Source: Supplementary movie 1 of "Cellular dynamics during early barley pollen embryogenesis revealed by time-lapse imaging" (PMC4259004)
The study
The authors isolate immature pollen from transgenic winter barley (cv. Igri), give it an inductive treatment (anthers in 0.4 M mannitol at 25°C for 1 day, then 4°C for 1 day; isolated pollen in SMB medium for 1 day), transfer it to KBP medium and follow individual grains by confocal live-cell imaging to see how each responds to culture.

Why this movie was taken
Most grains followed were uni-nucleate microspores; this movie is listed as showing a grain that was already bi-cellular. Left panel: GFP with an SV40 nuclear localization signal, driven by the maize UBIQUITIN1 promoter (green, marks nuclei). Right panel: the same field in DIC, acquired synchronously. Neighbouring grains are also in view. Z-stacks of 9 images were taken every 3 min; the interval between movie frames is not stated, and no clock or scale bar is printed.

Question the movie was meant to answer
What happens over time in culture to the nuclei, cell contents and size of a grain that is bi-cellular at the start?

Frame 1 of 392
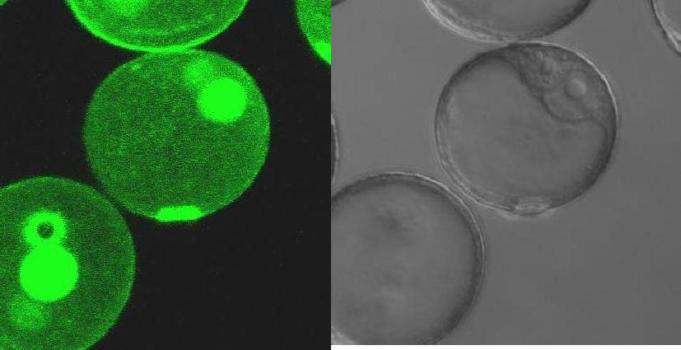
These are immature barley pollen grains held at a developmental choice. Normally a vacuolate microspore divides asymmetrically, leaving a large vegetative cell that fills with starch and a small generative cell that gives rise to the two sperm. Stress (here mannitol, then cold) can divert microspores or young bi-cellular pollen into embryogenesis, and the movie asks what a grain that has already divided does in culture.

The central grain is still highly vacuolate. A large, smooth vacuole fills most of it and presses the granular cytoplasm against the wall, where DIC shows a round body, probably the nucleolus, at the site of the strongest NLS-GFP signal. That large nucleus is probably vegetative. The smaller, much dimmer patch beside it could be the generative nucleus, weaker in reporter, but no wall between them is resolved, so one frame cannot confirm it.

The bright bar in the opposite wall coincides with a lens-shaped thickening in DIC, so it is probably the germ pore, fluorescing from its wall material rather than a nucleus. The hollow ring in the lower neighbour fits the same pore seen face-on, overlapping that grain's nucleus; a fainter patch lies on the nucleus's other side. The grains are rounded with intact outlines, consistent with maintained turgor.

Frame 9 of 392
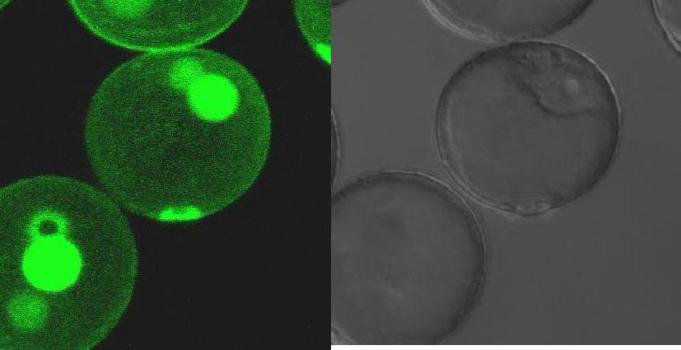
The vegetative cell is actively rearranging its cytoplasm while the grain keeps its size. The bright, probably vegetative nucleus slides a short way along the wall, and the cytoplasm's border with the vacuole changes shape repeatedly. Streaming and cytoskeletal forces probably drive this, although vacuole movements could contribute.

The fainter body beside it shifts too and is now a rounder, distinct spot, which strengthens the case for a generative nucleus. It brightens while the cytoplasm and pore dim, so it is either gaining NLS-GFP or moving into better focus; the movie cannot yet separate these. No division is seen.

The lower neighbour also pairs a bright nucleus with a faint one, so it may be bi-cellular as well. Its bright nucleus drifts clear of the hollow ring and then back over it while the ring stays put, supporting a pore fixed in the wall. Pore fluorescence fades in both grains, as expected if wall autofluorescence is bleaching without replacement.

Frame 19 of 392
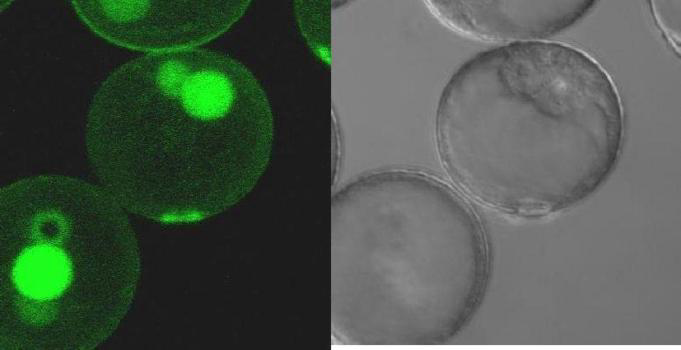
The grain is still reorganising its cytoplasm around two persistent nuclei, with no sign of division. In the central grain, the nuclei move a short way along the wall and stay neighbours, while the granular cytoplasm around them changes outline and a fold now extends down the flank. The large vacuole persists, so neither starch filling nor vacuole breakup has begun visibly. Streaming probably carries the nuclei.

The fainter nucleus dims and partly recovers, so its earlier brightening was probably a change in focus or position rather than steady NLS-GFP accumulation.

In the lower neighbour, the bright nucleus moves away from the pore while the faint one shifts toward it, until they partly overlap in view. Such independent movement suggests the faint nucleus is not fixed to the wall, but overlap does not show contact or fusion. Both grains' edges shift outward by only a percent or two, too little to separate swelling from drift.

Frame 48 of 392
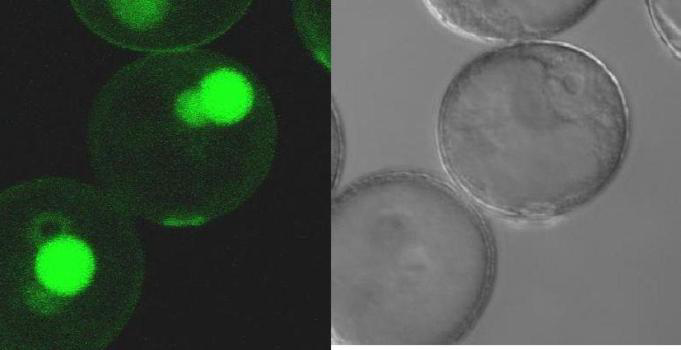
The grain remains bi-cellular in appearance, and its vegetative cytoplasm now moves both nuclei further along the wall. Partway through the interval, DIC resolves a round nucleolus-like body at each NLS-GFP spot. This strongly supports two real nuclei, although no wall around a generative cell is visible. The fainter nucleus then swings from the wall-facing side of its partner to the vacuole-facing side, so the presumed generative nucleus is probably no longer held at the wall, although a projected view limits that reading.

The compact cytoplasmic pocket spreads down the flank, and by the end the formerly smooth vacuole border is broken into irregular folds and granular patches. Streaming strands crossing the vacuole could explain this, as could a shift of focus; lasting vacuole breakup is not established. The bright nucleus appears slightly larger, but its saturated signal could produce that without true swelling.

In the lower neighbour, the bright nucleus wanders without dividing. Both pores keep dimming, which fits wall material that bleaches and is not replaced. The bright nuclei are saturated, so their steady look cannot show whether the reporter is bleaching or being renewed.

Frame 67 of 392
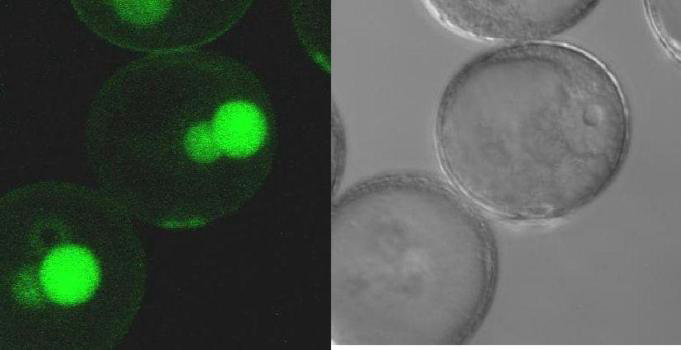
The vegetative cell keeps streaming, carrying the two nuclei together down the flank while both appear to stay in interphase. In the central grain the bright nucleus hugs the wall as it moves, and DIC shows one prominent nucleolus throughout. Early on, DIC also resolves a round nuclear outline matching the NLS-GFP disc, so the disc's size is probably close to real; it does not enlarge measurably here.

The fainter, presumed generative nucleus becomes a cleaner sphere on the vacuole-facing side. It swings partway around its partner, then partly back, without visibly separating. The pair may simply share one cytoplasmic pocket, although a physical link is possible; no generative-cell wall is resolved.

Folds and strand-like lines around the nuclei come and go, and the vacuole border is smooth again in places. This favours streaming or focus changes over lasting vacuole breakup. The lower neighbour's faint nucleus also shifts around its bright one, away from the pore. Neither grain divides or clearly changes size.

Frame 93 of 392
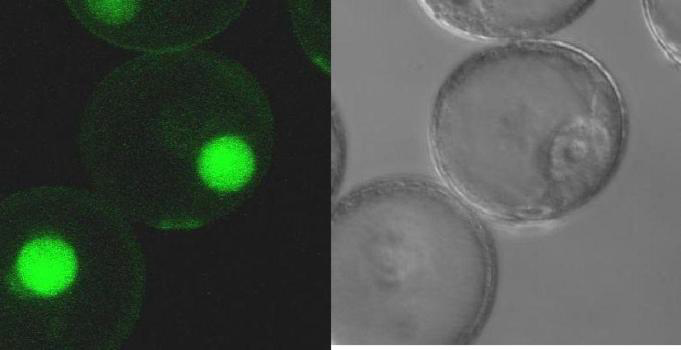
The vegetative cell is gathering its cytoplasm around the nuclei. In the central grain, the pair stays high on the flank for most of the interval, with the fainter, presumed generative nucleus below its partner on the vacuole side. Then both move quickly down the flank, while the broad cytoplasmic pocket rounds into a compact mass around a clear nucleolus, trailing a strand along the wall. The vacuole now bulges smoothly into the space the pocket left, which supports cytoskeletal streaming rather than vacuole breakup.

The fainter nucleus slides across the bright one until only one NLS-GFP disc remains visible. It is probably hidden in front of or behind its saturated partner. Nuclear fusion, which can double the genome in cultured pollen, is possible, but the remaining disc is not measurably larger; separate nuclei reappearing would rule it out.

The lower neighbour's bright nucleus likewise drifts over its faint companion, leaving only a trace at the rim. Neither grain shows mitosis or clear swelling.

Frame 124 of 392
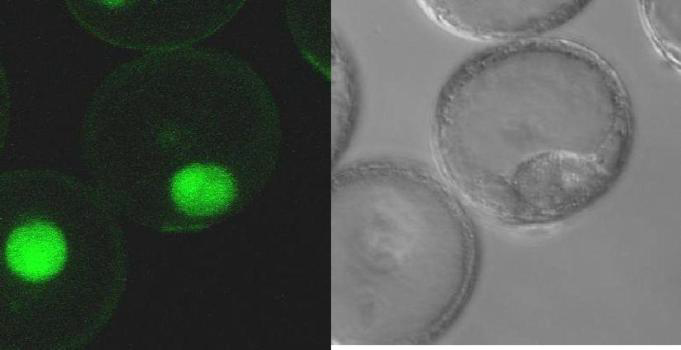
The central grain's two nuclei come back into view as separate bodies, and the grain begins to swell. The vegetative cytoplasm carries the nuclei from the flank to the wall beside the germ pore. On the way, the single NLS-GFP disc lengthens, then a smaller round lobe emerges on the vacuole-facing side. This lobe swings around its larger partner and ends overlapping its other side. The smaller, presumed generative nucleus was therefore probably hidden earlier, which argues against completed fusion. The two overlap so closely that contact or the start of fusion remains possible.

The smaller nucleus now looks as bright as its partner or brighter, while the larger one has dimmed. Changing depth in the focal stack, or signal adding where they overlap, could explain this; a true shift in NLS-GFP is less certain.

The trailing strand is lost as the pocket settles into a granular dome against the wall. The grain's outline widens steadily by about 3%, more than in any earlier interval, while the vacuole still fills most of it, so water uptake is the likely cause. No mitosis is visible. The lower neighbour's faint companion is no longer distinct.

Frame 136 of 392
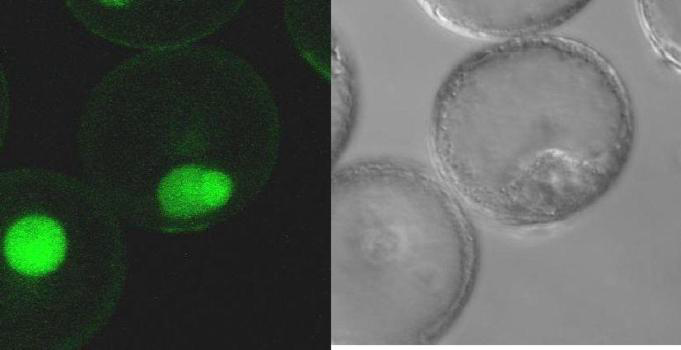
The central grain still holds two distinct nuclei, and its streaming vegetative cytoplasm keeps turning them around each other at the wall beside the pore. The smaller, presumed generative nucleus swings to the vacuole-facing side of its partner, sways from one side to the other, then disappears into a single NLS-GFP oval. It re-emerges as a lobe on the side opposite its starting position. This return weakens the case for fusion, although the nuclei may be touching.

The small lobe stays brighter than its partner even where it projects clear of it, so the earlier suggestion that overlap alone adds the signal now looks insufficient. Focal depth or a real shift in NLS-GFP remains possible. Bleaching of the larger nucleus cannot be excluded either, because the neighbour's nucleus is too near saturation to reveal a moderate loss.

Rounded folds and a strand on the flank appear and vanish around the cytoplasmic dome, consistent with continued streaming. The main vacuole persists and the grain widens only by about another 1%, without visible mitosis.

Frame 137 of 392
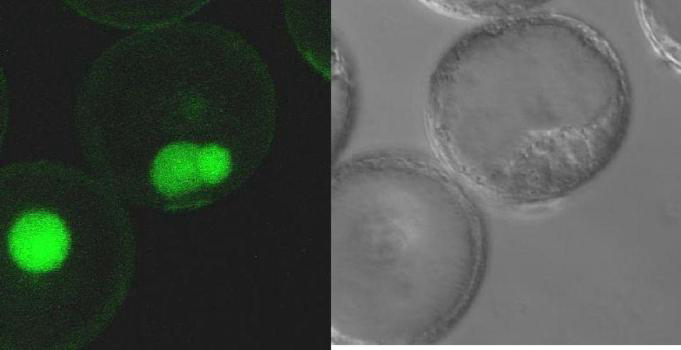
The central grain's two nuclei remain separate, and its vegetative cytoplasm has spread along the wall around them. The merged NLS-GFP oval now has a clear notch, with a small round nucleus beside a larger one. This further weakens the case for fusion, although the nuclei may still touch. The smaller, presumed generative nucleus stays brighter now that it overlaps its partner less, so added signal from overlap cannot be the main cause. Depth or a real difference in NLS-GFP level remains possible.

In DIC, the compact dome has become a broader wedge that reaches up the flank, with streaks at its vacuole-facing edge. Streaming probably reshaped it. However, the grains shift abruptly in the field and the neighbour's interior blurs, so a change of focal plane may contribute. A faint spot over the vacuole is probably cytoplasm in a strand or against the wall, not a third nucleus. The large vacuole and grain size are essentially unchanged, and no mitosis is visible.

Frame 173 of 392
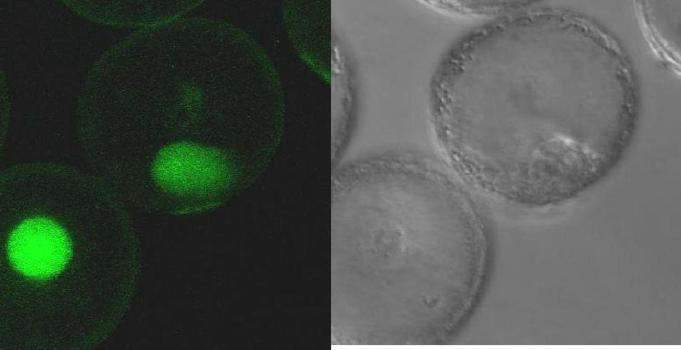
The central grain still holds two nuclei and goes on swelling. Its outline widens by about 3% in small steps in one direction, which suggests water uptake into the vacuole with the wall yielding.

The smaller, presumed generative nucleus slides over its partner, separates again with a clear notch, then overlaps until one oval remains. That separation again argues against completed fusion up to that point; the final oval alone cannot show it. Both nuclei lose NLS-GFP signal, and the smaller one ends dimmer and blurred, so its earlier extra brightness was probably a depth effect. The neighbour's nucleus looks unchanged but is saturated, so bleaching cannot be ruled out as a contribution.

The cytoplasm withdraws from the flank into a compact mound, while granules become clearer along the wall, probably through streaming. The faint spot over the vacuole wanders but stays near the grain's centre while the nuclei and cytoplasm lie at one pole. That fits a thin layer against the wall seen face-on, or an optical effect of the round grain, better than a strand. No mitosis is visible.

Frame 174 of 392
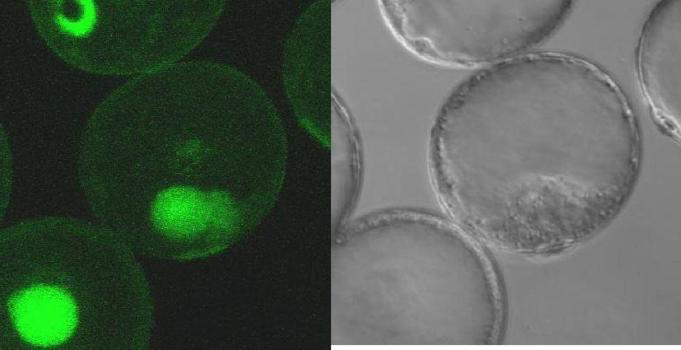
The central grain still has two separate nuclei. The oval that closed the last interval resolves into a round, brighter NLS-GFP nucleus and a smaller, dimmer lobe behind a shallow notch, so it was overlap, not completed fusion, although contact remains possible. Every grain jumps and the walls sharpen together, so the field was probably repositioned and refocused; the split could reflect the new focal plane as much as nuclear movement.

The same refocus limits the swelling reading: the central grain's slightly wider outline is no evidence of further growth. Granular cytoplasm still mounds against the pore wall beneath a large, smooth vacuole, and the faint spot over the vacuole persists, more diffuse.

The upper neighbour now shows a bright, hollow crescent near a wall irregularity, probably its pore, although a nucleus around an unlabelled nucleolus is possible. If it is a pore, its brightness fits less earlier light exposure outside the field, supporting bleaching of the central pore.

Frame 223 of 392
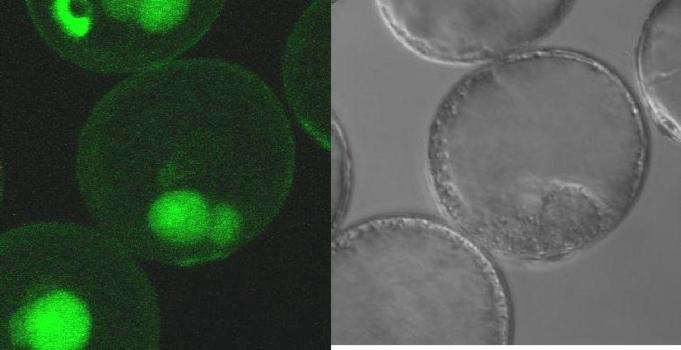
The central grain is swelling while remaining bi-nucleate. Its outline widens steadily by about 4% in both directions, with no sudden refocus to explain it. The vacuole still fills most of the grain, so water uptake with wall yielding is the likely cause. The lower neighbour swells faster, by about 8%, so the culture medium may be driving water into several grains.

The larger nucleus stays nearly in place near the pore, while its dimmer, presumed generative partner rocks against it, parting to a clear notch more than once. In DIC, a rounded granular domain repeatedly appears around the smaller nucleus. It could be the generative cell, though a streaming cytoplasmic fold would look similar.

The lower neighbour's companion nucleus briefly emerges and then overlaps again, so it had been hidden, not lost. In the upper neighbour, cytoplasm sweeps two nuclei into view past the bright hollow crescent, which stays fixed and so supports a pore. The two are similar in size, so they could be products of a symmetric division as well as a vegetative and generative pair. No mitosis is seen.

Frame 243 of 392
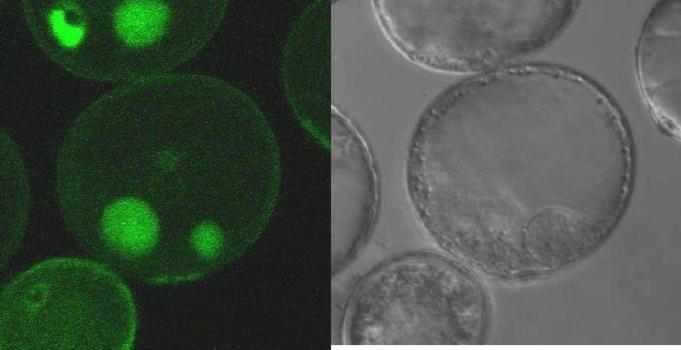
The central grain's two nuclei now part completely, while the lower neighbour loses turgor and apparently dies. In the central grain, the smaller nucleus goes from overlapping its partner to lying across a gap; the two briefly touch again before the gap widens. This rules out fusion up to now and argues against tight attachment between them. A smooth, rounded, granular body surrounds the smaller nucleus in DIC, larger than its NLS-GFP disc and present over several frames. It is therefore more likely a generative cell than a passing cytoplasmic fold, although it sits close to the wall near the pore, so it need not be free of it. The grain widens by only about 2%, and its large vacuole remains.

The lower neighbour, which had kept widening, shrinks abruptly by about a quarter in diameter and then to roughly a third, with material spilling beside it. Its nucleus still shines at first, then the NLS-GFP focus vanishes, leaving diffuse signal, coarse contents and the persistent pore ring. Membrane rupture and reporter leakage probably explain this, and the swelling beforehand makes wall overload a likely cause. The central grain drifts toward the vacated space.

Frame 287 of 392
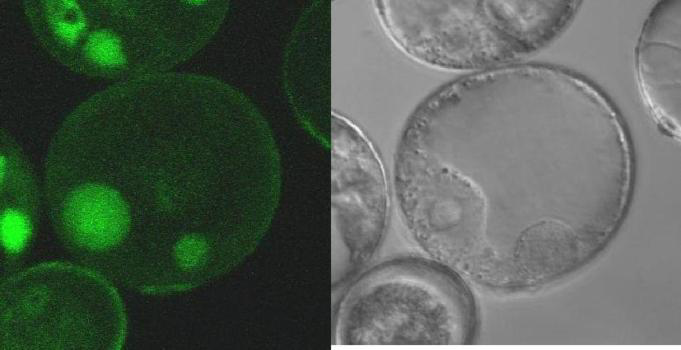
The vegetative nucleus of the central grain is enlarging as the grain swells. Its NLS-GFP disc widens by about an eighth while keeping nearly the same brightness, and the smaller nucleus changes little. Nuclear water uptake, chromatin loosening or DNA replication before division could explain this, though GFP cannot tell them apart. The grain widens by about another 5%.

The nuclei briefly touch, then part as streaming carries the vegetative nucleus up the flank in a sharply bounded pocket with a clear nucleolus. A rounded, granular body stays around the smaller nucleus, strengthening the case for a separate generative cell.

The upper neighbour divides. Its large nucleus turns into a diffuse cloud within a single frame step, as expected when the envelope breaks down and frees the reporter; about eight frames later two smaller nuclei take up signal on either side of a new DIC partition, probably a cell plate or wall. A transient speck between them could be lagging chromatin. The hollow crescent outlasts mitosis, supporting a pore, but later dims.

The lower neighbour's contents have pulled away from its wall without regaining nuclear signal, consistent with death.

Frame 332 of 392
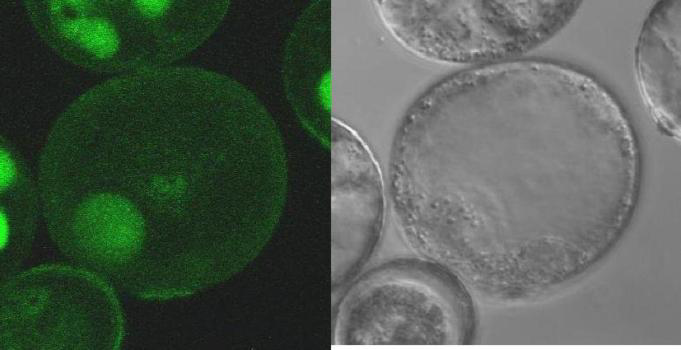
The smaller nucleus loses its NLS-GFP while the larger nucleus and the grain keep growing. The presumed generative nucleus stays a clear disc for most of the interval, then fades over about six to eight frames as its edge softens and the patch shifts toward the wall, leaving only a trace. The rounded granular body that held it remains, its border still visible in DIC while the signal fades. The upper neighbour's nucleus lost its signal in a single frame step and formed a broad cloud when it entered mitosis. The slow fade here, with no cloud filling the rounded body, therefore makes envelope breakdown less likely. Movement out of the focal stack fits better, or slow degeneration; the vegetative pocket and nucleolus also blur in DIC. Fusion is unlikely, because the nuclei were well apart when it faded.

The vegetative nucleus stays intact, widening by several percent and dimming. The grain swells by about another 5%, its vacuole still dominant. The faint patch over the vacuole changes shape but stays near the grain's centre, unlike a third nucleus carried by streaming.

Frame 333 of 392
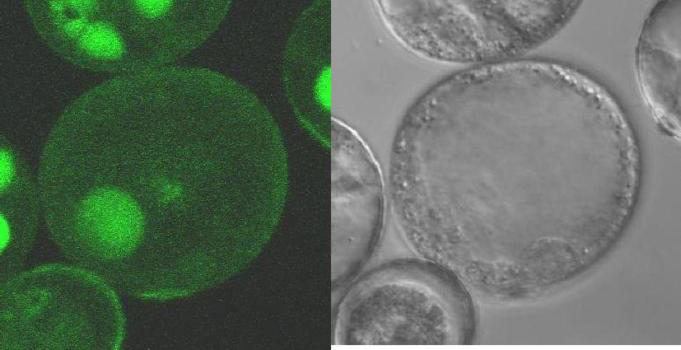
The smaller nucleus has not regained its NLS-GFP, and the central grain otherwise looks unchanged in size and nuclear position. The whole fluorescence field is brighter, including the empty medium, so the vegetative nucleus's apparent gain reflects a change in acquisition rather than new reporter. Even so, no disc returns inside the rounded granular body near the pore wall, whose border is now clearer in DIC. Simple dimming is therefore a less likely cause of the loss. A nucleus lying outside the imaged depth and nuclear degeneration both still fit; no separating daughter nuclei are visible to support division.

The curved folds around the vegetative pocket disappear in DIC while its nucleus stays put, so refocusing explains this better than streaming. The patch over the vacuole becomes more compact but stays irregular and near the grain's centre, as expected for cytoplasm against the wall or an optical effect. The upper neighbour's partition looks sharper in this plane, supporting a wall between its daughter nuclei.

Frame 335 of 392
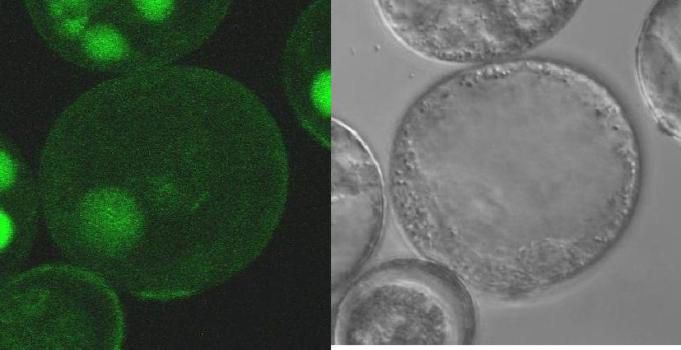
The central grain has not visibly advanced: its vegetative nucleus stays intact and in place, and the smaller nucleus has not regained a distinct NLS-GFP disc. The vegetative disc dims and its edge softens, but the pore, the medium and the upper neighbour's nuclei darken too. A return to lower acquisition brightness, with some focus change, therefore explains this better than reporter leaving the nucleus. The side neighbours' nuclei are too saturated to reveal a modest loss. With the disc's outline kept, there is no sign of envelope breakdown.

The rounded granular body near the pore first keeps its border in DIC, then merges into a lower granular mound. It could be flattening or losing its boundary, but the upper neighbour's partition blurs at the same time, so a focal change is likely. The patch over the vacuole fades and a short streak appears beside it, which streaming cytoplasm could produce. No daughter nuclei have appeared in the dozen or so frames since the smaller nucleus began to fade. The upper neighbour re-formed daughters in about eight, so mitosis looks less likely than a nucleus lost from focus or degenerating.

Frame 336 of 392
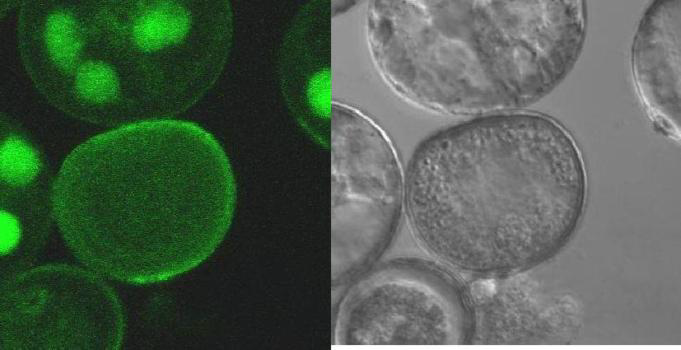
The central grain bursts, ending its time as a living bi-cellular grain. Within one frame step it loses more than a quarter of its diameter, probably over half its volume, and granular cytoplasm now lies outside beside the pore. In a related cereal, rice, the pore lacks exine (PMC11130342), so it is a likely weak point; turgor probably forced the contents out there, and the stretched wall then recoiled. This reinterprets the steady swelling: it ended in overload by water uptake, as probably also happened in the lower neighbour, rather than in productive growth.

The vegetative nucleus's NLS-GFP disc is gone, replaced by diffuse signal inside the grain. Its envelope probably ruptured and released the reporter, although the nucleus itself could have been expelled; the spilled material glows only faintly. Coarse granules now fill much of the former vacuole space, so the vacuole has probably collapsed. Why the smaller nucleus lost its signal can no longer be resolved.

The upper and left neighbours shift into the vacated space with bright, intact nuclei, so the rupture is confined to this grain.

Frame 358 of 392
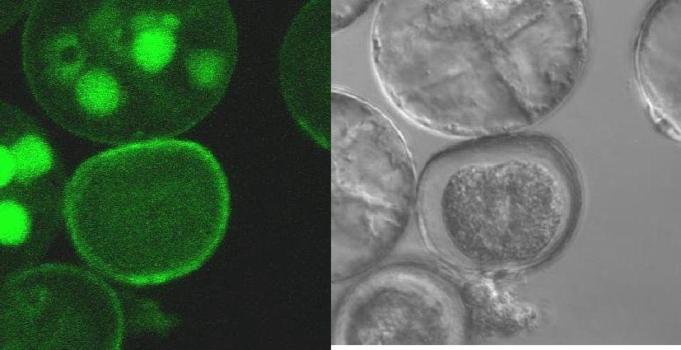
The burst grain is now a dead shell whose remaining contents pull away from the wall. The wall recoils by roughly another tenth in diameter, mostly early on. The granular cytoplasm then detaches, first on the side opposite the spill, and over many frames condenses into a compact mass, as in the lower neighbour. Coagulation or dehydration of dead cytoplasm explains this better than reversible plasmolysis, which needs an intact membrane. No nuclear NLS-GFP returns. The diffuse signal stays spread across the shell while the mass shrinks and only at the end is slightly stronger over the mass than in the gap beside it. Leaked reporter and wall autofluorescence therefore probably both contribute. The expelled material also condenses beside the pore.

The upper neighbour stays alive. One elongated nucleus fades over several frames into a diffuse patch, uncovering the stationary hollow ring, which supports a pore. Another nucleus appears across the partition. Mitosis or nuclei changing depth could explain this, as no paired daughters are resolved. The left neighbour shows at least three bright nuclei and a probable partition, so multinucleate development continues beside the dead grain.

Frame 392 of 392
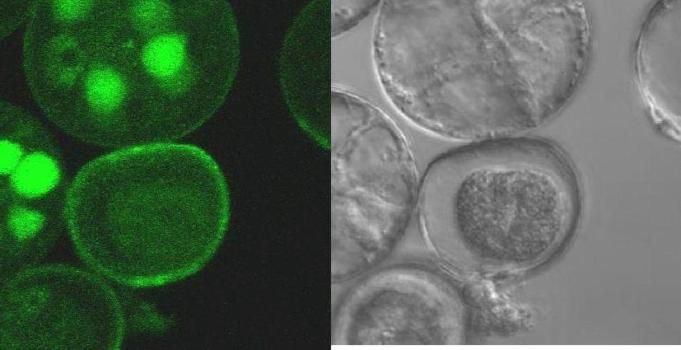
The dead central grain keeps condensing, while its living neighbours continue embryogenic-type nuclear multiplication. Its granular mass narrows by roughly another tenth, withdrawing from one flank as the wall holds its size. A dark gap in the fluorescence now opens along that flank, so part of the diffuse signal belongs to the dead cytoplasm, as leaked reporter or autofluorescence, and the rim to the wall.

The left neighbour probably completes a mitosis. One bright nucleus turns into a broad, dim cloud within a single frame step, and about eight frames later a smaller, compact, angular nucleus forms in the cloud's place, with a second small nucleus briefly in view beside it at the edge of the field. Envelope breakdown releasing NLS-GFP, then re-import into two daughters, fits this. A haze next to the grain's other bright nucleus also gives way to a bright nucleus, which could be a second division or a nucleus moving into view. The nucleus between them stays bright throughout, so division would be asynchronous.

In the upper neighbour, the dimmer nucleus drifts until it overlaps a bright one, and another enters view. The followed bi-cellular grain thus swelled and burst, with no completed division seen.

